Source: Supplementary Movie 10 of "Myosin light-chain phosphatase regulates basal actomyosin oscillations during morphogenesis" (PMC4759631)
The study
The authors use live imaging and mathematical modelling to study actin and myosin at the basal side of the follicle cells, the epithelium that surrounds the germline in egg chambers of the adult Drosophila ovary.

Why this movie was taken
It belongs to a drug experiment with jasplakinolide, which stabilises F-actin and is dissolved in DMSO. By file order and the main text, this file is the vehicle control (DMSO alone, 0.6%); the caption is shared with the drug-treated movie, so this is likely but not certain. It shows a cultured stage 10 egg chamber, with focus on the basal surface of the follicle cells. Green is Lifeact-GFP (F-actin); red is Sqh-mCherry (myosin regulatory light chain); overlap looks yellow. Single panel, no labels. The methods give one z-stack (11-12 slices, 0.42 µm apart) every 30 s; 48 frames would be about 24 min. No clock or scale bar is visible.

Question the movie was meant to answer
How do the amount and arrangement of basal F-actin and myosin behave over time in this medium, and how do the two signals relate to each other?

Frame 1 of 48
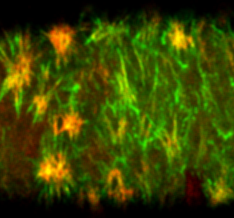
The follicle cells enclose the germline in a single epithelial layer. At its base, facing the surrounding matrix, each cell carries actin bundles anchored by integrin adhesions, on which myosin II pulls. From other work, stage 9–10 cells assemble these bundles mostly in parallel around the egg chamber's circumference, and pulses of ROCK, shut off by myosin phosphatase, switch myosin on and off about every 7 min (PMC5865161), without synchrony between cells (PMC7961075). This tension squeezes the chamber's girth and helps it elongate. Filament turnover probably lets the network recover after each contraction. The experiment tests that by stabilising F-actin, and this movie is probably the solvent baseline.

The cells already differ strongly. In many, Lifeact marks fine bundles running roughly circumferentially with little Sqh, suggesting low contractile load. In others, Sqh and F-actin are concentrated together in compact, star-shaped clusters, with actin-rich spikes radiating from a myosin-rich core. Myosin may have gathered filaments inward while their ends stayed anchored, but some spikes could be filopodia, which radiate from these bundles into neighbouring cells (PMC7174421). One sharply bounded cell at the flank has diffuse Sqh but almost no Lifeact, possibly because it lacks the reporter. These clusters are more condensed than typical parallel bundles; one frame cannot say whether they are transient contraction peaks or lasting collapsed networks.

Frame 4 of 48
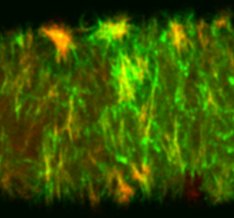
Basal contractility is switching between cells within about a minute and a half, so many of the star-shaped clusters were transient contraction peaks rather than collapsed networks. Several cells toward one end of the field relax almost together: their Sqh-rich cores dim progressively and fine, roughly circumferential bundles reappear where the stars had been. Myosin is probably being dephosphorylated and released while filament turnover and intact end anchors let the bundles spread out again.

Meanwhile other cells enter contraction. A central cell that held only slender bundles abruptly gains Lifeact signal in the last 30 s step, with a smaller Sqh rise, as a cell at the nearby flank forms a similar mass. These new assemblies are richer in Lifeact relative to Sqh than the older clusters, hinting that actin accumulates early and myosin catches up, perhaps downstream of Rho through formins and ROCK; the sampling is too coarse to prove that order. One flank cell stays condensed and narrows further, so cells do not share one clock.

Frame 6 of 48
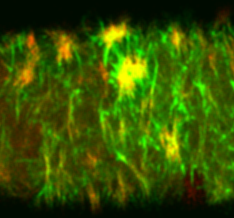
The central cell and its flank neighbour are moving from actin build-up into full contraction. Over about a minute, Sqh rises strongly within their Lifeact-rich masses, and the central cell's separate bundles merge into a dense core ringed by actin spikes. This fits myosin catching up with F-actin and reeling in filaments whose outer ends are probably still anchored, though the core is now near saturation and the final actin-to-myosin ratio cannot be judged.

A third cell, toward the opposite flank, draws its slender bundles into a similar cluster. The cell that had stayed condensed is now losing both signals and fraying from its edge, and clusters on the opposite flank loosen into thin bundles, so actin and myosin decline together.

At one end of the field, new foci appear that are Sqh-rich with modest Lifeact. This weakens a universal actin-first order; the ratio may partly reflect uneven reporter expression between cells.

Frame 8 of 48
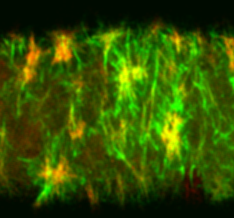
The central cell has passed its peak and is relaxing. Its dense core holds for about 30 s, then within the next step fades and splits into two foci, with actin spikes still radiating. Its flank neighbour starts dimming a step earlier. In neither does Sqh clearly fall before Lifeact, so myosin release and actin dispersal are closely coupled here. The remnants look rich in Lifeact, but so was this part of the epithelium before the pulse. From actin build-up to release, the central cell's pulse took roughly two minutes, and the surviving spikes suggest that its end anchors held.

Contraction passes to other cells. Near the opposite flank, two slender bundles gain Sqh and Lifeact together and are drawn into one star within a minute, so myosin probably loads onto existing bundles while actin is gathered or added. The third cell's cluster enlarges, and Lifeact-rich material condenses against its end with little Sqh, possibly actin being gathered in or newly polymerised. The Sqh-rich foci at one end of the field persist and compact, so pulse duration also differs between cells.

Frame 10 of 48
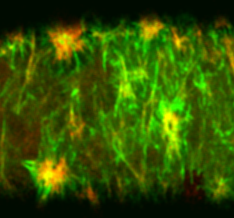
Basal contractility keeps passing between cells, and two adjacent cells at one end of the field show this most clearly. One releases its Sqh-rich focus over a minute, leaving a slender, roughly circumferential bundle that still carries some Sqh. Its neighbour goes on recruiting myosin and spreads into a large star. The bundle's return suggests that its anchors survived contraction and that filaments can slide back or be rebuilt, so these foci too were transient.

The central cell relaxes further, its second focus thinning as actin strands re-emerge. In the third cell, the core narrows and loses Sqh relative to Lifeact, while the actin-rich, myosin-poor cap at its end brightens, so local actin accumulation is not simply tracking myosin. Polymerisation or inward gathering could explain it.

The star near the opposite flank merges its two lobes into one mass. New pulses start at both flanks: one combines Sqh and Lifeact as it compacts, the other draws diffuse signal into a small star.

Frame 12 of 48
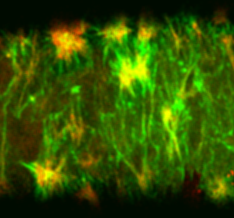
The central cell, which was relaxing, appears to re-enter contraction, so its network can be loaded again soon after release. Lifeact-rich material joins its two remnant foci within 30 s, then Sqh rises strongly in both lobes over the next step. This comes about two and a half to three minutes after its previous peak, which fits pulsing on a stock of filaments that was never fully dismantled. A new pulse of ROCK probably recruits myosin onto this actin; elsewhere in this epithelium ROCK rises about a minute before myosin while Rho1 activity at the junctions stays steady (PMC5865161). Filaments may be added too, though near-saturated Lifeact hides the final ratio. Strands at the adjacent flank gather into a Sqh-containing star almost simultaneously, as happened at the first pulse, suggesting a shared signal or mechanical coupling, though chance overlap is possible.

The third cell instead unwinds: its core thins into crossing bundles, and its actin-rich cap shrinks to a compact, still myosin-poor spot. The merged star near the opposite flank now fades while its actin spikes persist. The large Sqh-rich star toward one end stays contracted.

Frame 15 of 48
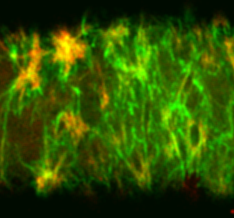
The central cell completes its second pulse and releases quickly, so its network survives repeated loading. Both lobes stay bright for about 30 s, then one fades before the other, and a minute later mainly Lifeact-rich strands remain. The adjacent flank star, which rose with it, also goes down with it, within about half a minute, so the two share both onset and release this time.

Toward one end of the field, slender bundles reload: Sqh and Lifeact build along them together, and they thicken into a branched Sqh-rich mass. Myosin is probably binding existing filaments and pulling them together. The neighbouring large star stays contracted and its core gains Lifeact as well as Sqh, suggesting that actin is still being gathered in or polymerised during a long pulse; Sqh is too near saturation there to judge the ratio.

Elsewhere, Sqh rises on loosely curved bundles beside the third cell, whose actin-rich spot opens into a myosin-poor meshwork. Two stars on the opposite flank loosen, so contraction and recovery still coexist across the epithelium.

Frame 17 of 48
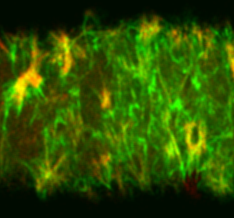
The large Sqh-rich star toward one end finally releases, showing that even this long pulse was reversible. Over a minute its broad core loses Sqh and Lifeact from the sides, leaving one thick, roughly circumferential bundle and smaller fragments. Myosin probably leaves the margins first while filaments there disassemble or slide outward. Its neighbour does the opposite: the branched mass shortens toward one end, its far arm thinning as a dense core rich in both markers grows, with actin spikes beyond it. This fits continued inward gathering against end anchors, perhaps with added polymerisation.

Beside the third cell, the curved bundles gain Sqh and Lifeact and thicken into a ring around a signal-poor gap, so myosin loading need not immediately produce a star. The third cell's meshwork recondenses into a myosin-poor spot, again separating actin accumulation from strong myosin recruitment. A flank cluster gains both markers in the last 30 s, while one on the opposite flank dims but keeps its radiating spikes.

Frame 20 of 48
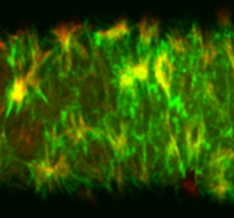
Contraction now starts in two adjacent cells near the middle of the epithelium, by different routes. In one, at the place where the central cell pulsed twice, a loose Lifeact-rich network condenses and gains Sqh within a minute, then widens into a two-lobed mass. This is apparently that cell's third pulse, about four minutes after the second began, and the flank assembly beside it again rises at the same time. In its other neighbour, Sqh and Lifeact first rise along an existing slender bundle; a second arm then strengthens to form a loop. Myosin is probably loading a ready-made scaffold here, while the first cell gathers or polymerises actin as it contracts. The loop ends beside a persistent actin-rich, myosin-poor spot, so recruitment is local and F-actin alone does not set it.

The earlier ring beside the third cell instead loses both markers and opens into separate bundles, without visibly passing through a star. The branched mass toward one end dismantles its Sqh-rich lobe into strands, while its other lobe stays dense, so release can be uneven within one assembly. Farther along the flank, a cluster peaks and fades within about 90 s.

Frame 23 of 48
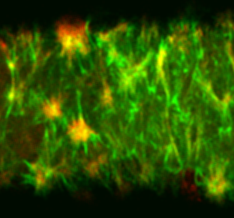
Contraction is moving into a group of nearby cells that held only sparse bundles, while the branched mass beside them finally releases its dense lobe. In one cell, separate spikes converge within a minute into a compact star rich in Sqh and Lifeact; one long actin spike stays attached, as expected if its far end is anchored. In another, a lone Lifeact-rich bundle comes first, a small focus forms at its end, and Sqh then fills a rounded star as the bundle disappears. Here actin precedes myosin, and the filaments were probably reeled in, although disassembly is possible. A flank star also enlarges, chiefly by gaining Sqh.

The two-lobed mass near the middle holds for about a minute, then collapses abruptly to Lifeact-rich strands. The adjacent loop instead closes into a single thick bundle that keeps both markers, so myosin can draw parallel arms together without making a star. The myosin-poor spot beside it thins, so that actin store also turns over or disperses.

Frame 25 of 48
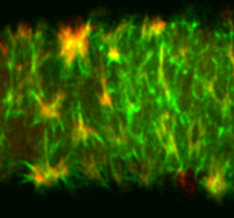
The two compact stars that had just formed are already relaxing, which puts their contractions at a couple of minutes or less. One loses most of its Sqh-rich core within a minute, but its actin spikes remain. The other opens into a branched V, as expected if tension drops while the outer anchors hold. Beside them, a smaller Sqh-containing focus sharpens, trailing a slender bundle, so neighbours still differ in phase.

Near the flank, a loose Lifeact-rich strand condenses within 30 s into a compact spot that also carries Sqh, then tightens further. This speed favours myosin gathering existing filaments over new polymerisation alone. The adjacent remnants of the two-lobed mass instead disperse into a fine meshwork. The large flank star goes on gaining Sqh and Lifeact in parallel, so myosin recruitment and actin gathering or assembly keep pace during this long pulse.

The thick bundle made from the closed loop thins and loses both markers, so it too is reversible. New Sqh-rich material appears at the same flank, and a star on the opposite flank broadens.

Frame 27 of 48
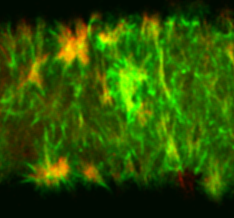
The cell near the middle whose two-lobed mass had dispersed into a meshwork appears to start another contraction, led by actin. Lifeact brightens across its meshwork within 30 s. A broad mass fringed with actin spikes then fills in over the next step, with Sqh rising modestly in its core. Brightening over so wide an area probably involves new polymerisation, perhaps formin-driven, as well as inward gathering, though neither can be seen directly.

Beside it, the compact spot dims and disappears within a minute. Nearer the flank, another patch gains Lifeact and Sqh together over the same minute, so contractility probably reassembles at a new site rather than moving intact. This flank assembly again rises in step with the middle cell, which makes chance a weaker explanation for their shared timing.

The branched V fades almost completely within 30 s, while a Sqh-rich star forms toward the end of the field from slender bundles. On the flank, the large star loses its Lifeact-rich centre and splits into lobes, as another focus compacts on the opposite flank. Most onsets and releases therefore remain local.

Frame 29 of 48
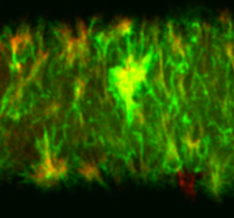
The cell near the middle now converts its actin-led build-up into a strong contraction. Sqh climbs through its Lifeact-rich core in both 30 s steps, while the fringe of separate spikes merges into a denser, sharper-edged mass. Myosin is probably loading the fresh actin and pulling it together, although near-saturation hides the final ratio.

Next to it, contractility shifts within the flank assembly. Sqh and Lifeact fade at one end, leaving forked, actin-rich strands, and concentrate at the other, so myosin is probably released and recruited locally within one network. The large flank star dims throughout, while the star toward the end of the field opens back into slanting bundles after about a minute. Above it, a Lifeact-bright strand appears first and Sqh then builds along it.

In the flank cell without Lifeact, Sqh strengthens and resolves into strands. Myosin is probably decorating unlabelled bundles there, which supports a missing reporter rather than missing actin.

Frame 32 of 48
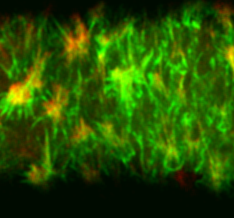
The slanting bundles toward one end of the field, which had just opened from a star, are pulled into a new, stronger contraction. Sqh and Lifeact rise together at one end within 30 s, then condense over the next minute into a dense core. Actin spikes fan from one side and a thick bundle from the other, as expected if myosin reels in filaments between anchored ends. Beside it, a faint patch becomes a Sqh-rich star and enlarges, while a flank cell gathers diffuse Sqh into a tighter star.

The cell near the middle holds its peak for about 30 s, then releases over a minute. Sqh drops from its core first, leaving a broad Lifeact-rich mass whose fringe separates again into strands, so myosin probably leaves before the actin disassembles.

In the cell without Lifeact, Sqh strands fade back to a dim haze, suggesting that its myosin cycles too. A spiked star on that flank shrinks, but its long actin spike survives.

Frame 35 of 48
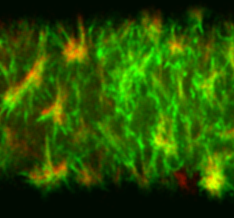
The large contraction toward one end of the field releases by redistribution rather than simple fading. Sqh leaves the dense core and strengthens along the attached bundle within 30–60 s, until one slender, slanting bundle remains, still carrying myosin. Local release at one end probably lets actin extend again while tension persists along the bundle. The adjacent star opens into a branched form, whereas one nearer the flank instead compacts around two persistent spikes.

On the opposite flank, a loose cluster gains Lifeact and Sqh together and condenses over 90 s into a dense core, so gathering and recruitment are closely coupled here. Near the other flank, Sqh first appears along separate strands, then concentrates into a small star in the last 30 s, suggesting myosin loading of existing bundles.

The cell near the middle disperses further into a Lifeact-rich, Sqh-poor meshwork, supporting actin outlasting myosin. The flank star that had shrunk spreads again as Sqh builds on the far side of its enduring spike, so that scaffold can be reused.

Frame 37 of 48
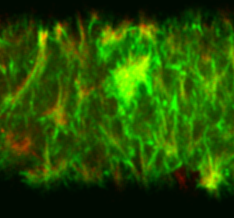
The cell near the middle starts another contraction about three minutes after its last peak. Its meshwork brightens in Lifeact and draws into a two-armed mass within 30 s, then fills in over the next step as Sqh rises through the core, slightly behind the actin. The leftover meshwork probably serves as the scaffold, with some new polymerisation; myosin then loads it. Between this mass and the flank, the patch that has risen with this cell at earlier pulses gains Sqh and Lifeact in both steps, again in phase with it.

Most stars around it release. The compact Sqh-rich star nearer the flank loosens, then dissolves within a minute, but its two spikes persist. The small star formed from strands fades within 30 s, and the opposite-flank core begins shrinking. The slender bundle thins and concentrates both markers at its flank end, perhaps near an anchor. Toward the same end of the field, diffuse Sqh condenses into a patch with little Lifeact, so strong actin build-up is not a universal first step.

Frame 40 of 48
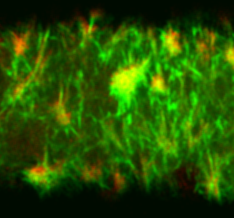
The cell near the middle consolidates its pulse into a contraction. Its two-armed mass retracts one arm and rounds up over 90 s as Sqh rises through the core, leaving separate actin spikes on the flank side. Sqh seems strongest along the flank-facing edge, but the two channels have drifted apart in that direction across the whole field, so this is not evidence of local recruitment; Lifeact in the core is again near saturation.

Beside it, Sqh and Lifeact brighten together on faint bundles within 30 s, then tighten into a small dense spot. Nearer the same flank, diffuse Sqh condenses into a star, and another Sqh-rich star forms toward one end of the field. The patch between the mass and the flank peaks alongside the middle cell but releases sooner, leaving slanting strands, so a shared onset does not fix a shared duration. The Sqh patch with little Lifeact also disperses without accumulating actin.

The slender bundle loses its bright flank end, and Sqh then concentrates at the opposite end, so myosin loading shifts along a persistent scaffold. On the opposite flank, one star builds while another opens into spikes.

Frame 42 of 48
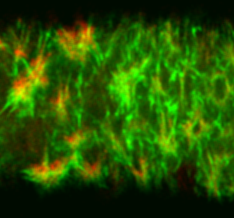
The persistent slender bundle toward one end of the field is reused as the scaffold for a large contraction. Sqh and Lifeact rise together along it within 30 s, then broaden over the next step into a thick mass with an actin-rich fringe at one end. The lateral widening suggests that recruitment spreads to neighbouring filaments, probably with some new polymerisation, rather than only reeling in the original bundle. At the nearby flank, Sqh and Lifeact fill a broad, fan-shaped array of strands over the same minute. The star beside the bundle shrinks, so neighbours still differ in phase.

The cell near the middle releases, with Sqh and Lifeact declining together. A Lifeact-rich meshwork remains, as between its earlier pulses, so a reserve of filaments probably persists at low myosin load. The small dense spot beside it opens into a strand, and a flank star fades.

Farther along, two arms gain both markers around a signal-poor gap, and a fainter ring appears nearby, so loading again need not start as a star. On the opposite flank, the large star adds a second Sqh-rich lobe.

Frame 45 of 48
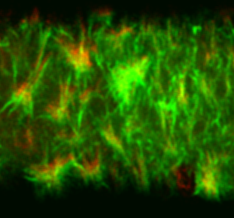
The fan-shaped array at the flank turns into a compact contraction: over 90 s its broad, Sqh-rich strands draw away from the flank into a dense star, leaving thin bundles behind. Myosin is probably reeling in filaments whose outer ends stay anchored, with some release at the margins. The neighbouring large contraction unwinds instead. Its long arm thins first while the core holds for about a minute, then the core dims, leaving slender bundles that still carry Sqh.

The cell near the middle dims for 30 s, then Lifeact brightens along one arm and fills a broad mass in the last step, with Sqh rising more modestly. This is another pulse in which actin slightly leads, and it begins about four and a half minutes after the previous one began, much the same interval as before, so this cell keeps a fairly regular rhythm.

On the opposite flank, loose strands condense into a star as Sqh strengthens in the adjacent cell without Lifeact, supporting recurrent myosin loading there. The two arms around a gap fade without forming a star.

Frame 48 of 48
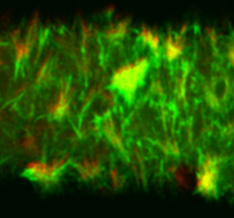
The cell near the middle turns its latest actin-led build-up into a contraction. Sqh rises through the Lifeact-rich mass over the first minute and then holds, the notch between its arms fills, and the fringe tightens into a sharp wedge. The Sqh rim on its flank side matches the drift between channels seen in other stars, so it does not show biased recruitment.

The compact star made from the fan-shaped array releases over 90 s, leaving slender bundles that still carry some Sqh. Farther along that flank, two adjacent assemblies condense from fine strands, gaining both markers together. Toward one end, one star dissolves as a Sqh-rich one forms nearby. On the opposite flank, a star densifies while Sqh in the adjacent cell without Lifeact loses its strands and becomes diffuse.

By the end, after roughly 24 min, cells still contract and recover locally, with no general collapse. Lifeact holds steady, while Sqh across the field has fallen by about 40%, including its diffuse background; bleaching is the likeliest reason, because the cycles continue. Filament turnover therefore probably remains sufficient for repeated contraction, as expected of a solvent control.

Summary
Each follicle cell repeatedly contracts and releases its basal actin network. Myosin probably gathers actin toward a core while the outer ends stay anchored, then leaves so that bundles spread out again. Stars present at the start were already relaxing by 1.5 min (frame 4), and many pulses lasted about two minutes, although some were longer. At 30 s per frame, the central cell, or at least one fixed region, pulsed six times, with Sqh peaks near 2.5, 6, 10, 14, 19 and 23 min, or every 3.5–5 min; the period reported elsewhere is about 7 min (PMC5865161). A flank assembly beside it started all six pulses within roughly half a minute of it. Other cells were mostly out of phase. Some made rings, loops or thick bundles instead of stars, and persistent bundles and spikes were loaded again. Cycling continued to the end, which suggests that filament turnover remained sufficient.

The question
The movie answers this in good part. Basal F-actin and Sqh alternate between sparse, roughly circumferential bundles and dense clusters, without general collapse (frames 1, 12, 25, 35, 48), and the two signals rise and fall together closely. Across local pulses, Lifeact usually reached half its rise first, by about 10–15 s, most clearly in the central cell (frames 26–28). During release neither marker consistently led. Lags this short lie below the 30 s sampling and hold only as an average. Lifeact stayed steady overall, whereas Sqh fell by about 40%, probably through bleaching, so late pulses cannot be compared with early ones by Sqh brightness. Saturated Lifeact at peaks, uneven reporter expression and unmarked cell borders also prevent firm ratios. The channels drift apart in the second half, so Sqh rims on one side of stars are not biological. In the companion jasplakinolide movie, cells condense into dense masses that persist, unlike here; this supports reading this file as the solvent control. An undosed control under the same conditions is needed to exclude effects of DMSO.

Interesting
First, the central cell and the flank assembly beside it pulsed in step six times (frames 4, 12, 20, 27, 37, 46), although contractions in this epithelium are described as asynchronous (PMC7961075). Filopodia that couple neighbouring networks (PMC7174421) or a shared signal could explain this, or both may belong to one cell. Confidence is high for the shared timing, low for the cause; a membrane marker with a ROCK reporter, and laser cutting between them, would test it.

Second, an actin-rich spot near the third cell stayed myosin-poor while nearby bundles loaded (frames 8–20). It may be a polymerisation site or a store of inactive filaments. Confidence is moderate that actin and myosin separate there, low on its cause; photobleaching labelled G-actin, with formin or Arp2/3 depletion, would help.

Third, one bundle and a flank spike outlasted contractions and were reused (frames 35–42 and 25–35). Stable adhesions could give the network a structural memory. Confidence is moderate for reuse, low for mechanism; tracking talin through pulses, or cutting a spike by laser, would test it.

